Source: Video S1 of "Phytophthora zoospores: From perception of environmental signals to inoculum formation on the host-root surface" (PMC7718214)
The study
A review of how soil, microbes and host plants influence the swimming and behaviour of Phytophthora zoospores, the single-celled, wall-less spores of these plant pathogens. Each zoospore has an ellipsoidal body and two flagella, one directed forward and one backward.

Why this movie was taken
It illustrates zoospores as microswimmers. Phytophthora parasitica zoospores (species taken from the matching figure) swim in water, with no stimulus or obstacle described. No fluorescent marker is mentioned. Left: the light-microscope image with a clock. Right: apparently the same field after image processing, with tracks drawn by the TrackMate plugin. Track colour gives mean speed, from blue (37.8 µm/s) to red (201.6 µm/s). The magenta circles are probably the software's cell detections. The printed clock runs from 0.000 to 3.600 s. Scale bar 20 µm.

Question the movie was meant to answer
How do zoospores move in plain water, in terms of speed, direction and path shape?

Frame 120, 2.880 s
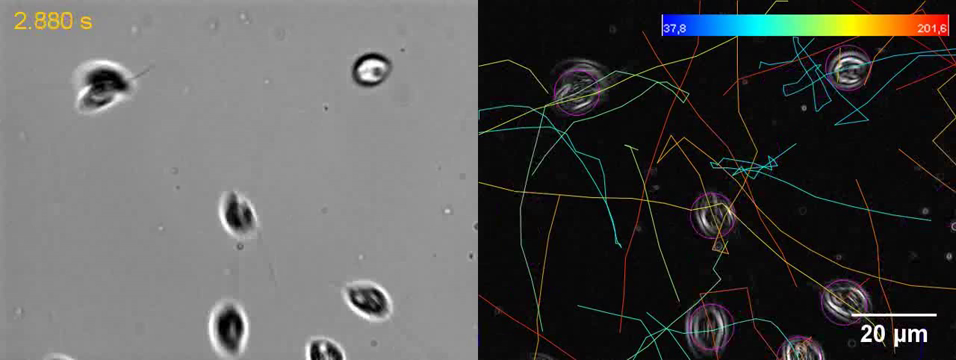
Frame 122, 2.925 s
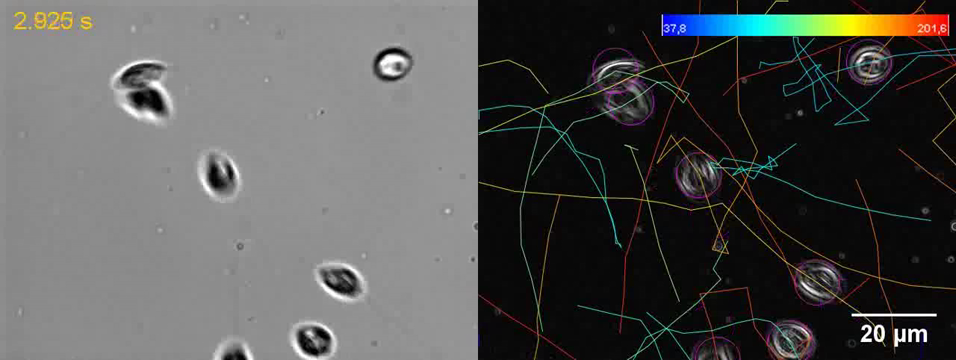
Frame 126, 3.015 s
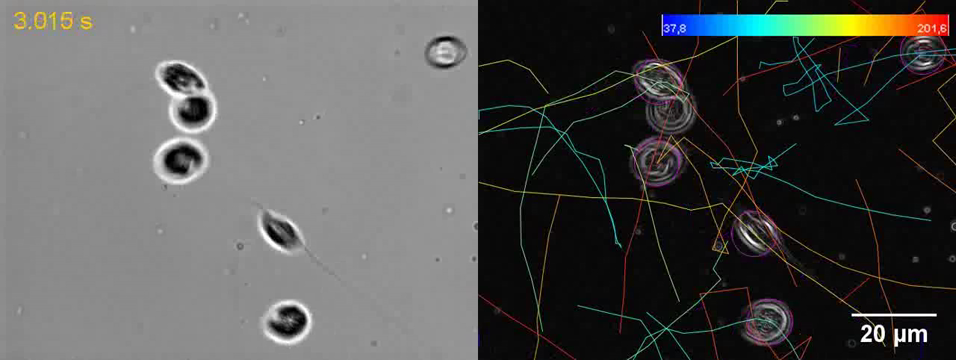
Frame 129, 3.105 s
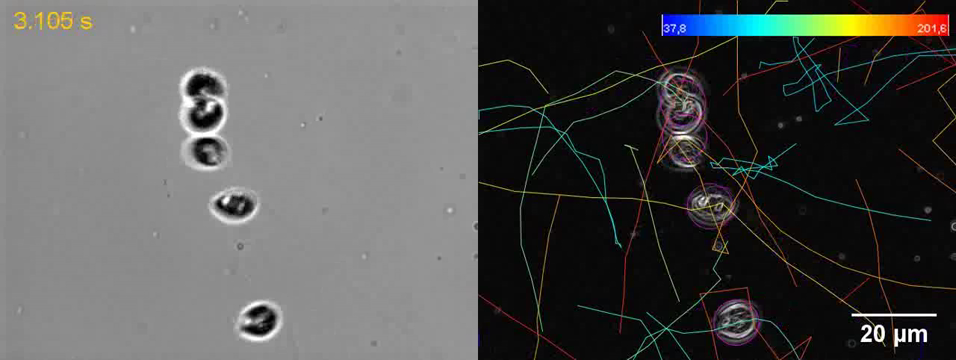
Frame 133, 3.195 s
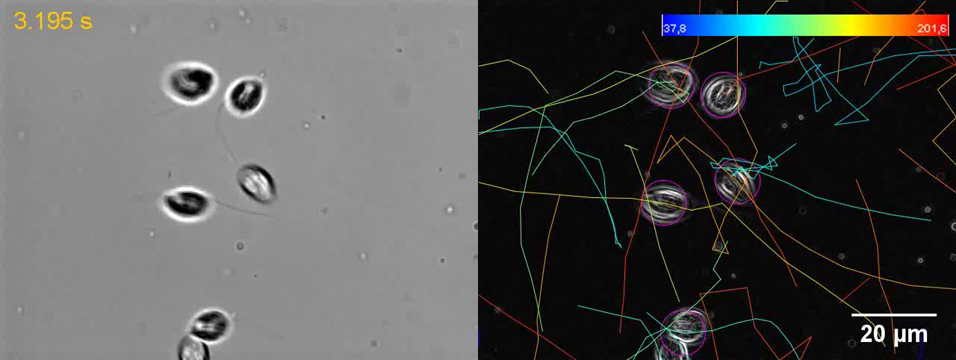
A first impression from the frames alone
Nearly every visible zoospore is slow at once, including an isolated cell and a runner about a body length from its neighbours. Seen: around 3.06-3.105 s the three crowded cells creep or slow, the runner below brakes from about 220 to 75 µm/s, and the isolated lowest cell is near 65-90 µm/s. Most look round with a heavy dark halo. By 3.195-3.285 s most are running again. My notes treated these as a local crowd plus separate self-timed stalls, but together they make a field-wide dip. Contact cannot explain the isolated cell. Inference: a brief shared cue (flow pulse, vibration, light, chemical) or long-range hydrodynamic coupling could do it. Chance is a serious alternative with five cells, and the recoveries are staggered. A weaker multi-cell stall at about 1.71-1.935 s gives a second episode to test.

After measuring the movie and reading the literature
Swimming spores slow together, perhaps only by chance
Five swimming plant-pathogen spores had overlapping but staggered slow moments over about a tenth of a second, which is borderline against chance for cells that often stop to turn, and a cell described as isolated had just been passed by another.

What cannot be tested comes first: this is one episode with five cells in one clip, without free tracers, depth or a disturbance log, so the cause of each stop is unknown.

The first reader saw nearly every zoospore slow around 3.06-3.105 s and proposed a shared cue. I removed repeated images, tracked the cells and corrected the crowd by hand. The dip is real: mean speed goes from 205 µm/s at 2.880 s to 77 at 3.060 s and 182 at 3.330 s. Four of five cells are below 100 µm/s in the deepest step; below 120 it is five of five.

The slow moments are nevertheless staggered. The lower cell is slowest from 2.970 s, while the runner still moves at 214; two crowded cells follow at 3.015 s; the runner brakes from 3.060 s, when the first cells are recovering. A sixth cell was not slowing at the start, but left before the deepest step, so it counts only partly. The "isolated" cell had just been passed by the runner at 15-17 µm, and the runner braked 14-19 µm from a crowded cell. No flagellar contact was shown.

Is it chance? A third of all steps are slow. Shuffled tracks match the observed slow fraction often at cut-offs of 60, 80 and 100 (p 0.61, 0.28, 0.14), but less at 120 (p 0.036; 0.052 with an alternative cell identity). The lowest mean gives p 0.051 or 0.248 by null. Variance of the mean (0.015, 0.037) and pairwise covariance (about 0.04) lean against pure chance, as does the post hoc window in one null (0.017) but not the other (0.089). Without this episode the covariance is unremarkable (p 0.20). These are uncorrected and borderline.

Encounter-triggered stopping would explain an excess, yet onsets are 9 of 54 running steps with a neighbour under 20 µm and 9 of 89 otherwise (p 0.30), with no steady distance trend. Light and fixed debris are steady; flow is untested.

Stopping itself is ordinary. P. parasitica runs are broken by stops in which speed falls, the cell turns and running resumes, with mean run 1.0 s and stop 0.37 s (PMC9068220); other species do likewise (PMC11554144). Rounded, haloed bodies suggest turning or tilting, which also lowers apparent speed.

The source paper presents the movie as random swimming and, in the text and figures I viewed, does not report coincident slowing. Its other movies cannot test it cell by cell. Verdict: a real, staggered, local dip, best explained by overlapping turns with perhaps some crowd effect; a field-wide cue is not supported, though not excluded.

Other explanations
1) Encounter-triggered stopping. For: T, M and L come within 7-12 µm and all stop; runner brakes 14-19 µm from L. Against: the test I ran does not support it as a rule. Stall onsets per running step: 9/54 with a neighbour nearer than 20 µm, 9/89 otherwise (Fisher p 0.30); by class <12: 3/24, 12-20: 6/30, 20-35: 8/59, >35: 1/30. Slow fraction has no steady distance trend (0.34, 0.39, 0.38, 0.19, 0.46). L and T crossed at 4.5 µm at about 250 µm/s without stopping (depths unknown). About 35% for some of these stops; underpowered.
2) Out-of-plane turning lowers projected speed: round bodies, heavy halos. Depth unmeasured. About 40% as a contributor.
3) Common external cue. For: 5/5 below 120 in one step and borderline shuffles. Against: staggered minima, sixth cell not slowing at the start; background brightness 143.5-143.7 and fixed-debris shift under about 0.1 px. Fixed debris cannot report flow, so flow is untested. About 8%.
4) Long-range hydrodynamic or chemical coupling: no distance trend; untested directly. About 5%.
5) Duplicate frames: removed; about 1%.

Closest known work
PMC9068220 (opened passages): P. parasitica in thin water film; straight runs broken by turns where speed drops, sometimes near zero, then recovers; mean run 1.0 s, mean stop 0.37 s. Same: stop-turn-run. Left as new: only the near-coincidence of stops in several cells, one event of borderline significance.
PMC11554144 (opened passages): four other Phytophthora species run and tumble; velocity plummets in tumbles; cites tumbling on collision with a surface. No coincident stops in what I read.
PMC10206458 (abstract only): Paramecium avoidance reactions at obstacles.
PMC7409359 (abstract only): K+-induced coordinated motion in P. parasitica.

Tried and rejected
Duplicate frames removed. Automatic linking failed in the crowd and was corrected by hand; the alternative L/T identity leaves step means in the episode unchanged. Light or stage shift: none seen. Two shuffle nulls, four cut-offs, episode-removed covariance, and stall onset by neighbour distance. Other-movie motion index too coarse. Searches for contagious or synchronized stopping found no matching report.

